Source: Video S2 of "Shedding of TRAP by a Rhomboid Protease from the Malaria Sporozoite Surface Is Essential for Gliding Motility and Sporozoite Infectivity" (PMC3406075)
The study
The authors work with sporozoites of the rodent malaria parasite Plasmodium berghei, the stage passed from mosquito to mammal. TRAP is a transmembrane adhesin linked to the parasite's internal actomyosin motor. They change sequences in TRAP where proteases might cut it, and test shedding, motility and infectivity.

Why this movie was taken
It is one of three live-imaging movies, with a recombinant control (TRAP-rWT, Video S1) and another mutant (TRAP-FFF, Video S3). This one shows TRAP-VAL, in which the putative rhomboid protease site in the transmembrane domain is changed from AGGIIGG to VALIIGV. Salivary gland sporozoites lie in a glass-bottom dish at 37°C under a laser scanning confocal microscope. The parent line expresses GFP throughout the parasite, so green should show the whole sporozoite, not TRAP. Single panel; the printed clock runs from 0 to 236 s and appears flipped top to bottom, so the image may be mirrored and turning direction is uncertain. No scale bar is visible.

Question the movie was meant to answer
How do sporozoites carrying this TRAP mutation move on glass, in pattern, speed and continuity?

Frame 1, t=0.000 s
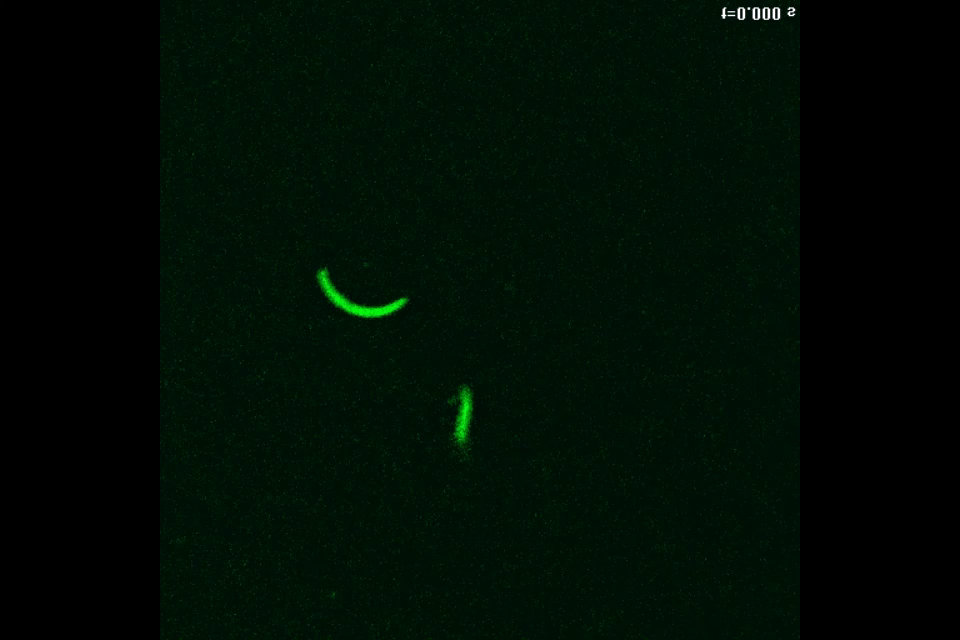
Two *Plasmodium berghei* sporozoites have settled at the glass, and the question is whether a parasite whose TRAP is probably hard to cut can still glide. Cytoplasmic GFP fills each cell, so it reports body shape and position but not where TRAP is. A sporozoite glides without cilia or shape change. From other work, myosin anchored in the inner membrane complex, just under the plasma membrane, drives actin filaments rearward. TRAP's cytoplasmic tail is thought to couple to that actin while its outer domains grip the substrate, so the cell slides forward. Adhesions must then be released, and rhomboid cleavage within the membrane is one proposed way to do it. Wild-type salivary gland sporozoites typically circle at about 1–2 µm/s. If VAL blocks release, gliding could become slow, halting or stuck; if other proteases or detachment routes compensate, it could look nearly normal.

One sporozoite lies flat, its whole crescent in focus; this curvature, held by the pellicle and its microtubules, normally sets the circular path. The other appears shorter and straighter with blurred ends, so it is probably tilted, with part of its body outside the optical section, and perhaps less fully attached. A single frame cannot show whether either is moving or which end leads.

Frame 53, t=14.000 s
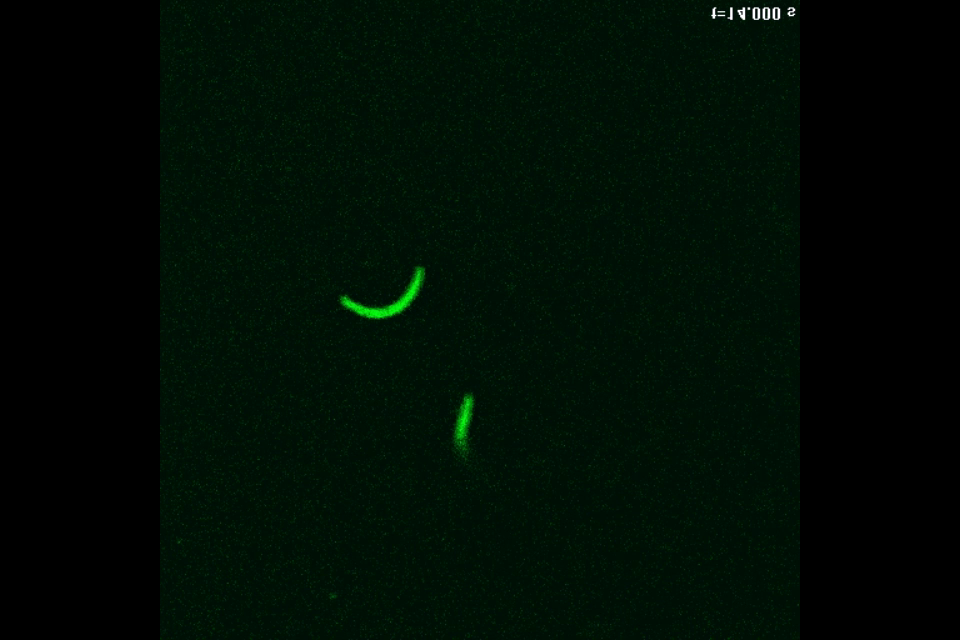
The flat sporozoite creeps, then glides forward, so a parasite with VAL-mutant TRAP can still turn motor force into movement and let go of at least some of its adhesions. For about 8 s it advances only slightly, then slides along its own curve, ending about a third of a body length ahead. The front and rear ends advance by similar amounts, as expected if rearward actin flow carries the whole cell over the glass. The leading end is probably apical, since sporozoites glide that end first. If the cell is about 11 µm long, the faster phase runs near 0.5 µm/s, below typical wild-type speed.

The slow start could reflect adhesions that release late, but wild-type sporozoites also pause, so one episode cannot implicate TRAP cleavage. The second sporozoite makes small changes in tilt without travelling and keeps one end blurred, which fits partial attachment. Its staying in place rules out stage drift as the cause of the first cell's advance.

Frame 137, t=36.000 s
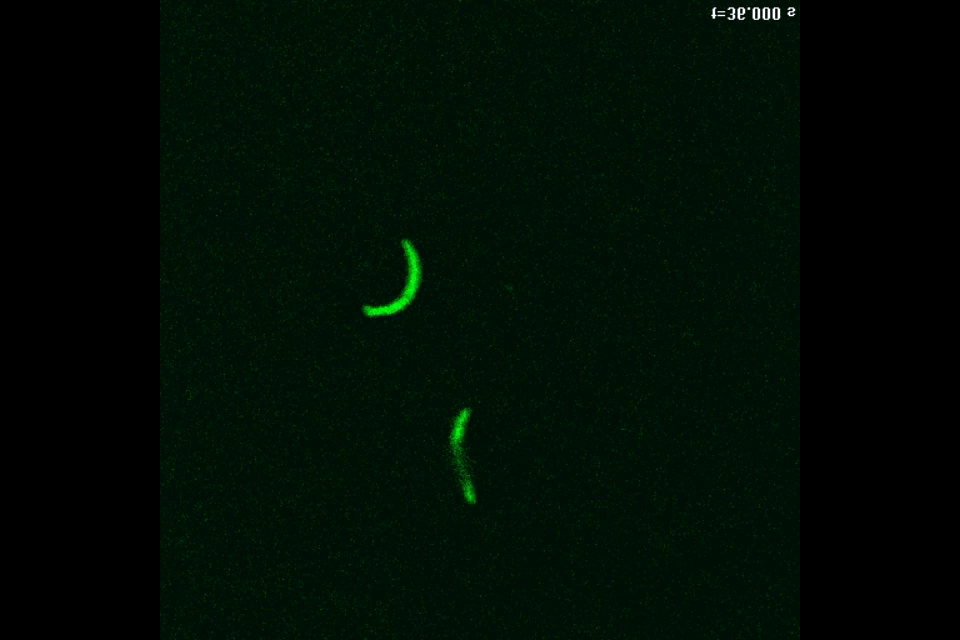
The flat sporozoite reverses along its own arc, so the motor is working but travel is not yet steady. Between 14 and 20 s it slips back about a quarter of a body length, while the end it backs toward blurs and probably lifts off the glass. It holds until about 24 s, then glides the other way by roughly half a body length, coming fully into focus. Assuming an 11 µm cell, this run is near 0.4–0.5 µm/s. Persisting grip with incomplete TRAP release could cause such a rebound, but wild-type sporozoites can also move back and forth over one adhesion site. The reversal weakens my earlier assumption that the leading end is apical.

The second sporozoite is probably attaching further. Its free end swings down into focus by 36 s, leaving the middle dimmer, as if arched above the glass between two contacts. In other work, sporozoites often attach by their ends before the middle settles and gliding starts.

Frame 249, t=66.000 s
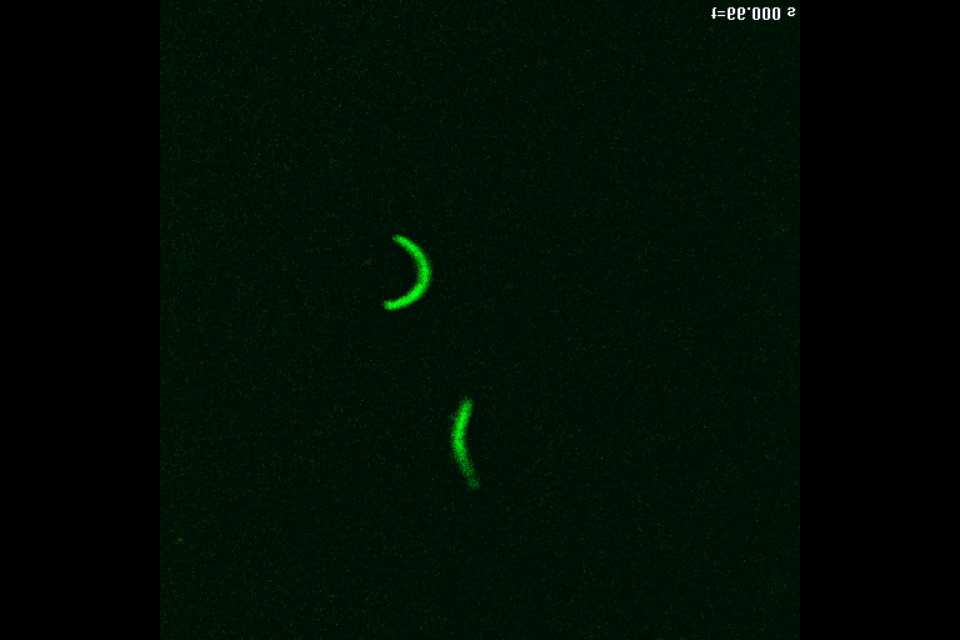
The flat sporozoite nearly stalls, so having a working motor is not giving this mutant parasite sustained circular gliding. It creeps along its arc by under a fifth of a body length by 46 s, with the end farther from its neighbour leading, then stays almost still until 60 s. By 66 s the middle bows outward and the ends draw closer, probably through bending against a persisting grip or slight tilt, with little net travel. Residual adhesion through TRAP that is hard to cut would fit, but so would poorly coordinated adhesion sites or an ordinary pause.

The second sporozoite stays arched between its end contacts until about 50 s, then its middle comes into focus by 54–56 s, supporting a settling step. Once flat, it slides lengthwise toward its neighbour by about a quarter of a body length between 54 and 60 s, both ends moving at first, near 0.4 µm/s if 11 µm long. The slide does not last: the end nearer its neighbour blurs at 60 s, and by 66 s that end is back in focus while the other swings sideways and dims, with part of the gain lost. Flat contact therefore allows a short glide, but the contacts are then exchanged rather than kept, so the mutant can still let go of glass.

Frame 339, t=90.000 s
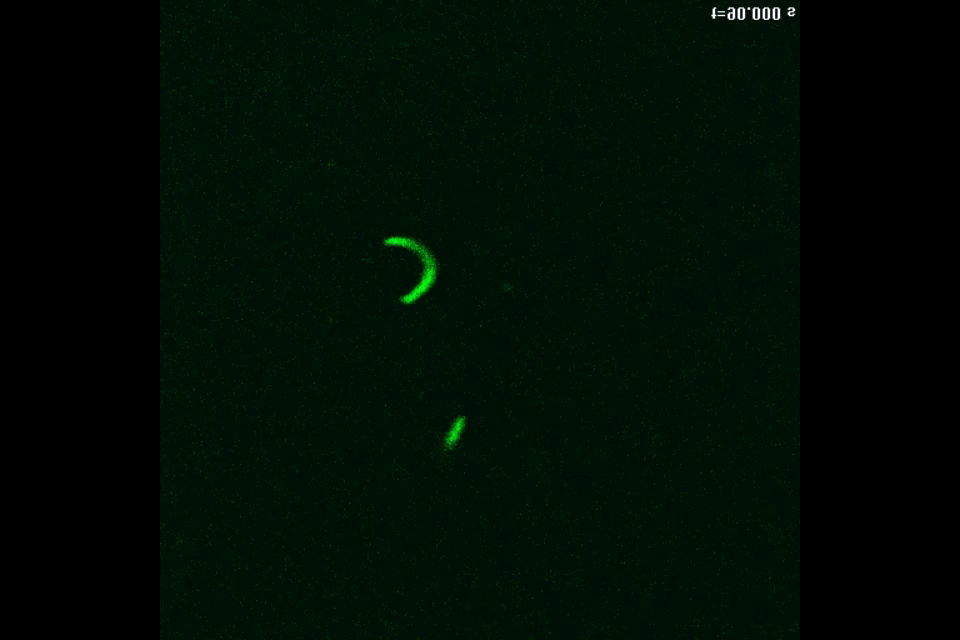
The flat sporozoite's motor still yields only tiny displacements: the cell creeps along its arc with the end farther from its neighbour leading, slips back slightly around 76–80 s, then advances again by 90 s. The net gain is about 15% of a body length, or under 0.1 µm/s assuming an 11 µm cell, far below typical wild-type gliding. From about 80 s, the body between its middle and leading end dims while both ends stay bright, so this stretch has probably lifted off the glass. Force may be pulling between separate contacts that do not release together; poor TRAP shedding could cause this, but so could weak or uneven adhesion.

The second sporozoite loses most of its flat contact. Its dim end returns to focus at 74 s, then the visible body shortens until only about a third remains, probably because the cell tilts upright on a small contact. Focus drift is unlikely, since its neighbour stays largely sharp. The settling I suggested at 56 s therefore did not last, and detachment remains possible for this mutant.

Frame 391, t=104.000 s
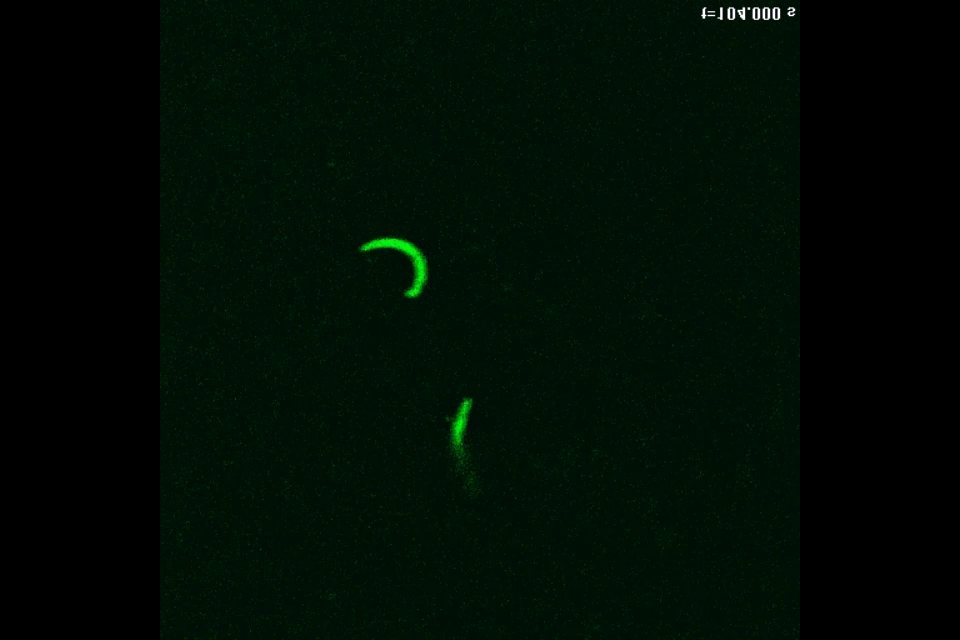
The flat sporozoite lays its raised stretch back down, and its front moves forward while its rear stays nearly in place. Between 94 and 96 s the dim part sharpens along the whole crescent and the front jumps by about 15% of a body length. The front creeps on until 100 s, then slips back slightly by 104 s. The rear moves much less and ends slightly hooked, so most of this advance is probably the arc flattening and opening rather than whole-cell gliding. A lingering rear adhesion would explain both the hook and the recoil. Poor release of VAL-mutant TRAP could cause that grip, although wild-type sporozoites also stretch against slow-releasing rear contacts.

The second sporozoite stays tilted up and pivots slightly through 100 s, then leans back toward the glass by 104 s. About half of its body is now bright, with the rest trailing off dimly out of focus, which supports the upright-tilt reading. Detachment has not followed: the cell has apparently kept a contact, but has not settled enough to glide.

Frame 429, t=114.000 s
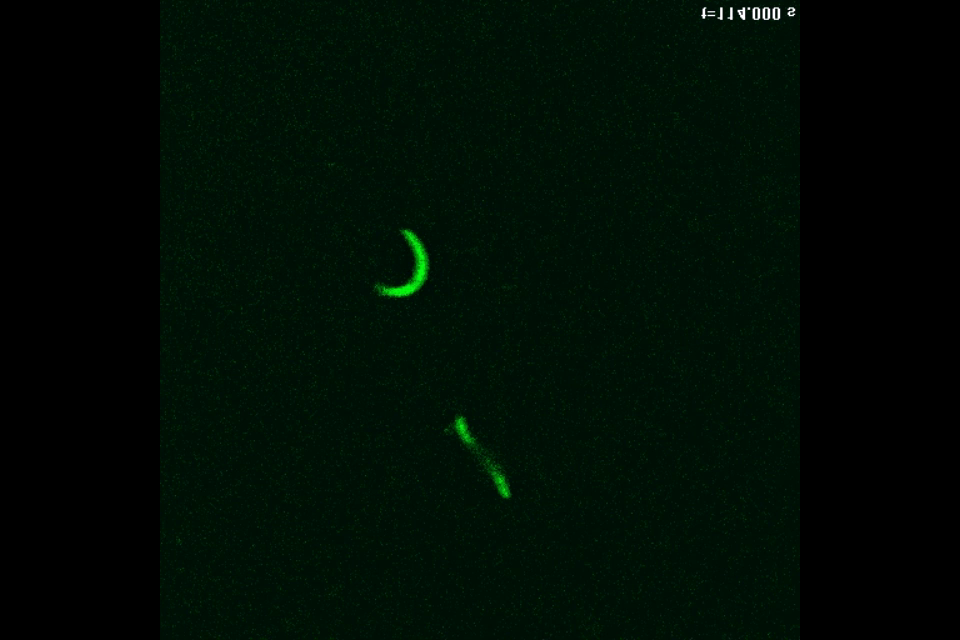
The flat sporozoite reverses, then swings round when its far contact gives way, which suggests that adhesion release, more than weak motor force, limits its movement. The end nearer its neighbour now leads. It creeps forward while the opposite end stays almost fixed until 110 s, slightly opening the crescent. The held end begins to slip by 112 s, then by 114 s the cell has turned about 50° around a point close to its middle. The freed end sweeps about a third of a body length, near 1.8 µm/s if 11 µm long, but the middle moves only about a tenth. This is mostly a pivot on a remaining contact, so the fast tip does not report gliding speed. The new front is left blurred, probably lifted. Slow TRAP release could have let strain build up before this swing, though weak adhesion away from the pivot would allow it too. Because the hooked end moved first, my earlier idea that it was a stuck rear contact now looks weaker.

The second sporozoite's far end drops toward focus, lifts at 112 s, then returns in a new place, leaving the middle dim again. It is probably exchanging end contacts rather than gliding.

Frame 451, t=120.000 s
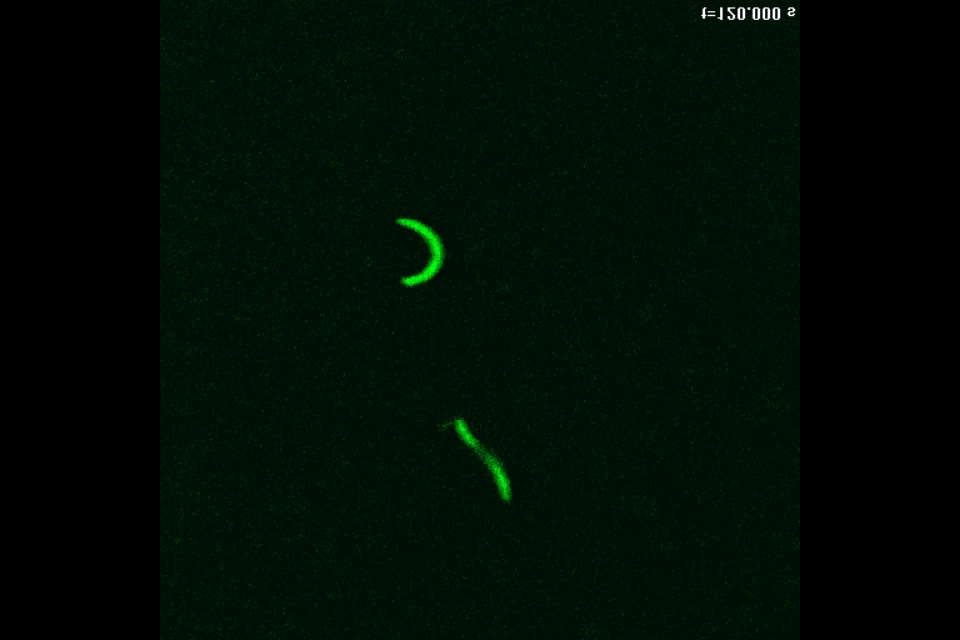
The flat sporozoite reverses again, giving back much of its last lurch, so breaking a contact does not commit this mutant parasite to one direction. Its lifted front returns to focus by 116–118 s with little travel. Between 118 and 120 s the end farther from its neighbour takes the lead and the cell slips back about a fifth of a body length along its curve, also shifting slightly sideways. That is near 1 µm/s for an 11 µm cell. Elastic recoil toward an unreleased contact would fit, but so would the motor pulling the other way. This weakens my earlier view that release is the main limit. In other work, sporozoites lacking TRAP also move back and forth, so the VAL change may impair coordinated TRAP function as well as, or instead of, detachment.

The second sporozoite pivots on its nearly fixed near end. Its far end swings sideways by 116 s as the middle brightens, probably settling lower, then swings back by 120 s without gliding.

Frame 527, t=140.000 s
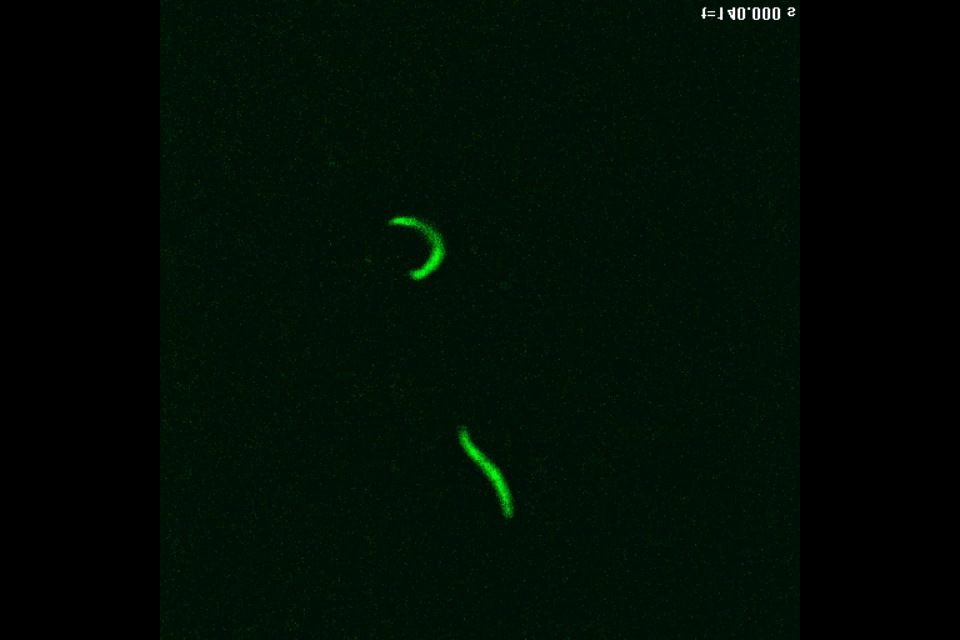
Both sporozoites move slightly, but neither reaches continuous gliding. The flat cell creeps along its arc with the end farther from its neighbour leading, gaining about 10% of a body length, mostly by 132 s. That averages about 0.05 µm/s, again assuming an 11 µm cell. By 136 s the stretch between its middle and leading end dims while both ends stay bright, much as at 80–90 s. This repeated arching fits separate end contacts pulling out of step, as VAL-TRAP that releases poorly might cause, but weak adhesion along the body would also explain it.

The second sporozoite's middle comes into focus by 126 s, and between 132 and 140 s the cell slides lengthwise away from its neighbour, the far end leading by about 0.15 µm/s. This is slower than its brief slide the other way at 54–60 s. A faint GFP-positive appendage lies beside its rear end and merges with it by about 140 s. A similar projection was already beside this end in the first seconds and again before this slide began, so the cell probably carries it, as a membrane tether, bleb or attached debris, rather than laying it down as a trail while gliding.

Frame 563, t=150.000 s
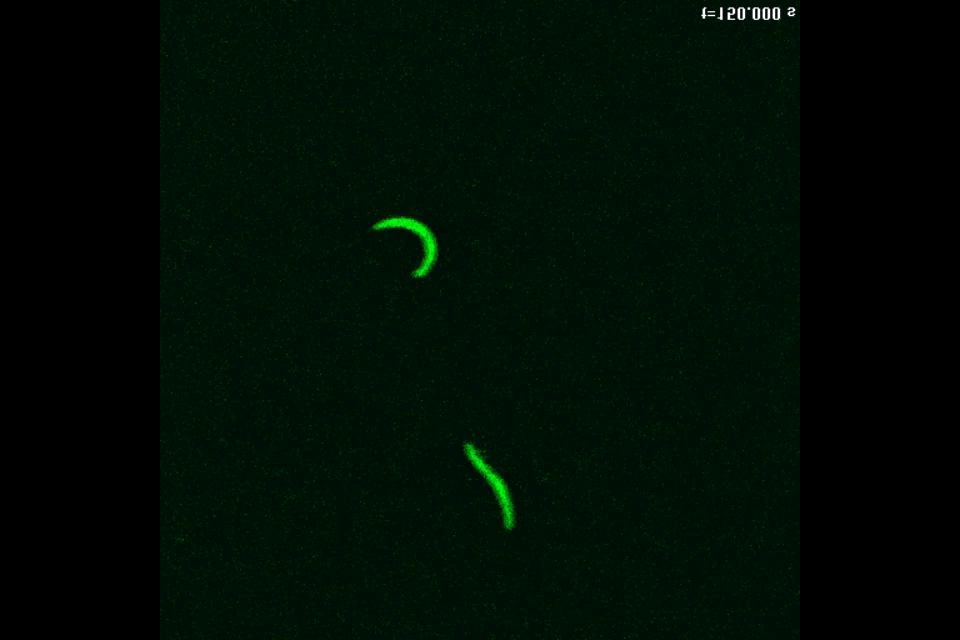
The flat sporozoite repeats an earlier cycle, arching, laying its body down and reaching forward, so this mutant's adhesions seem to turn over but not in step along the cell. The arch persists until 144 s, then returns to focus by 146 s. The front then advances along the curve, gaining about 15–20% of a body length by 150 s, or roughly 0.3 µm/s for an 11 µm cell. The rear barely moves, so the arch flattening and the arc opening account for much of the gain, as at 94–104 s. A persistent rear contact would explain this, whether VAL-TRAP releases slowly or forces are poorly coordinated.

The second sporozoite keeps sliding away from its neighbour, far end first. Its dim rear tip is lost by 142 s, then it nearly pauses until 146 s before both ends advance together, near 0.2 µm/s. This concerted movement strengthens the case for slow gliding over pivoting. A faint projection now lies along the other side of its rear; it may be the same appendage, swept round as the cell moves past it.

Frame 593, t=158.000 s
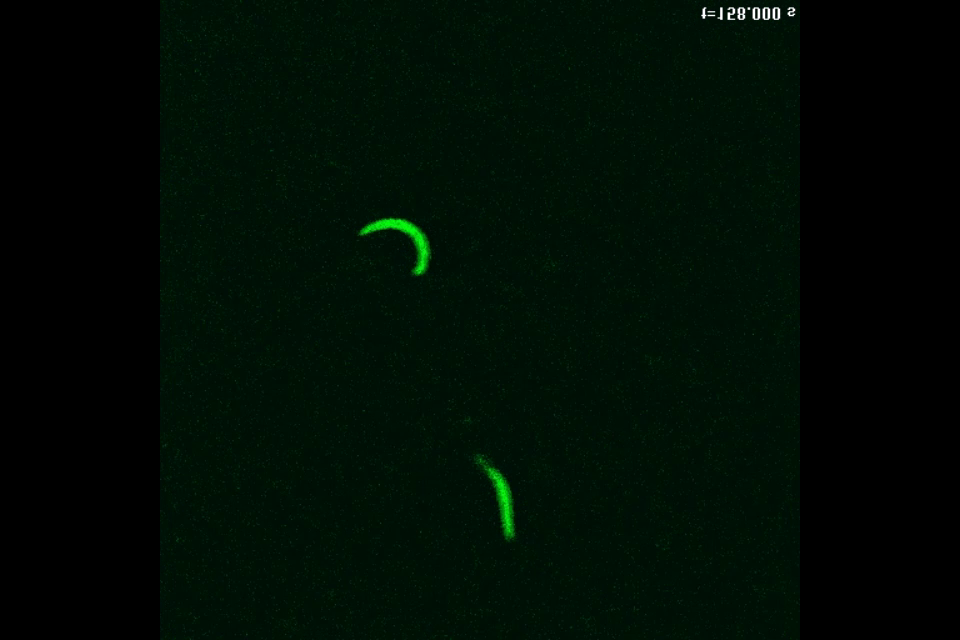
The second sporozoite keeps gliding slowly, then lifts its rear, so this mutant can release trailing contacts while its front holds. Both ends move away from its neighbour until about 154 s, the front advancing near 0.15 µm/s for an 11 µm cell. The front then slows as the rear quarter or so dims through 156 and 158 s, probably rising off the glass. Rear release normally helps a glider advance, but here no faster run follows, so release alone does not restore speed. The cell may instead be losing flat contact again, as it did around 80 s.

The flat sporozoite first shifts slightly sideways toward the inside of its curve, then reaches forward between 156 and 158 s. Its front gains about 13% of a body length overall, while its rear tip swings back and ends almost where it began. The crescent opens again, which fits a lingering rear contact, whether from slow VAL-TRAP release or uneven motor pull along the body.

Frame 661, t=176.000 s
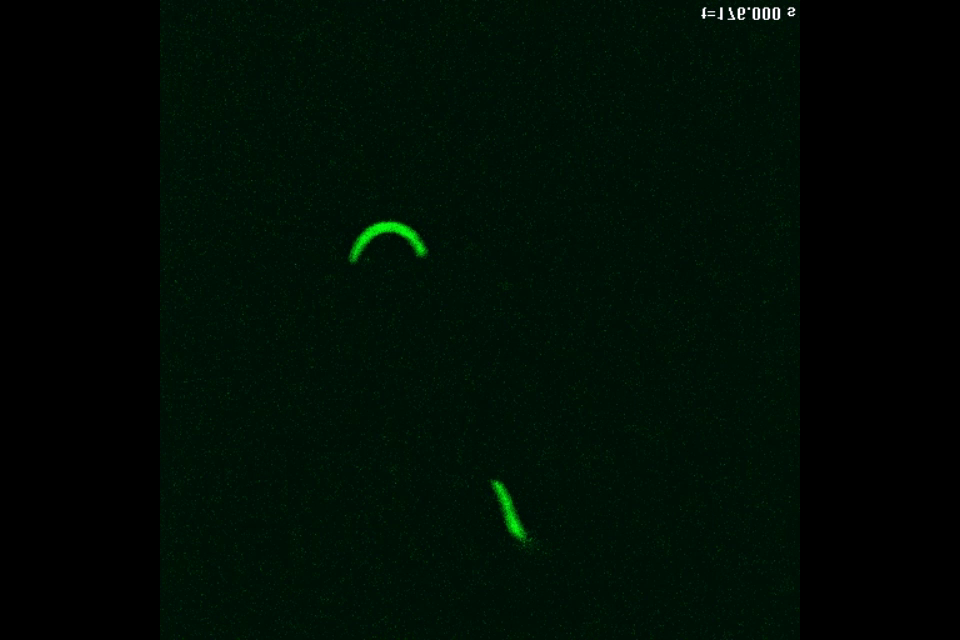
The flat sporozoite finally moves as a unit, so its rear contact is not permanently locked. After a small advance by 164 s, the cell slips back about 6% of a body length by 166 s and holds until 168 s. Both ends then glide along the arc together by about 20% of a body length by 176 s, with the end farther from its neighbour still leading. That is near 0.3 µm/s for an 11 µm cell, still well below typical wild-type speed. The crescent becomes evenly curved and the rear bend relaxes, so this advance owes less to the arc opening than those at 150 and 158 s did. The rear adhesion has probably let go, by slow cleavage of VAL-TRAP, another protease, or simple unbinding.

The second sporozoite's slow glide runs out. Its front gains a little by 160–164 s, then stalls as its dim rear mostly leaves focus. By 176 s the visible rear is sharper, while the front tip fades. The cell is probably tilting again and shifting its contact, so it loses flat grip rather than sticking fast.

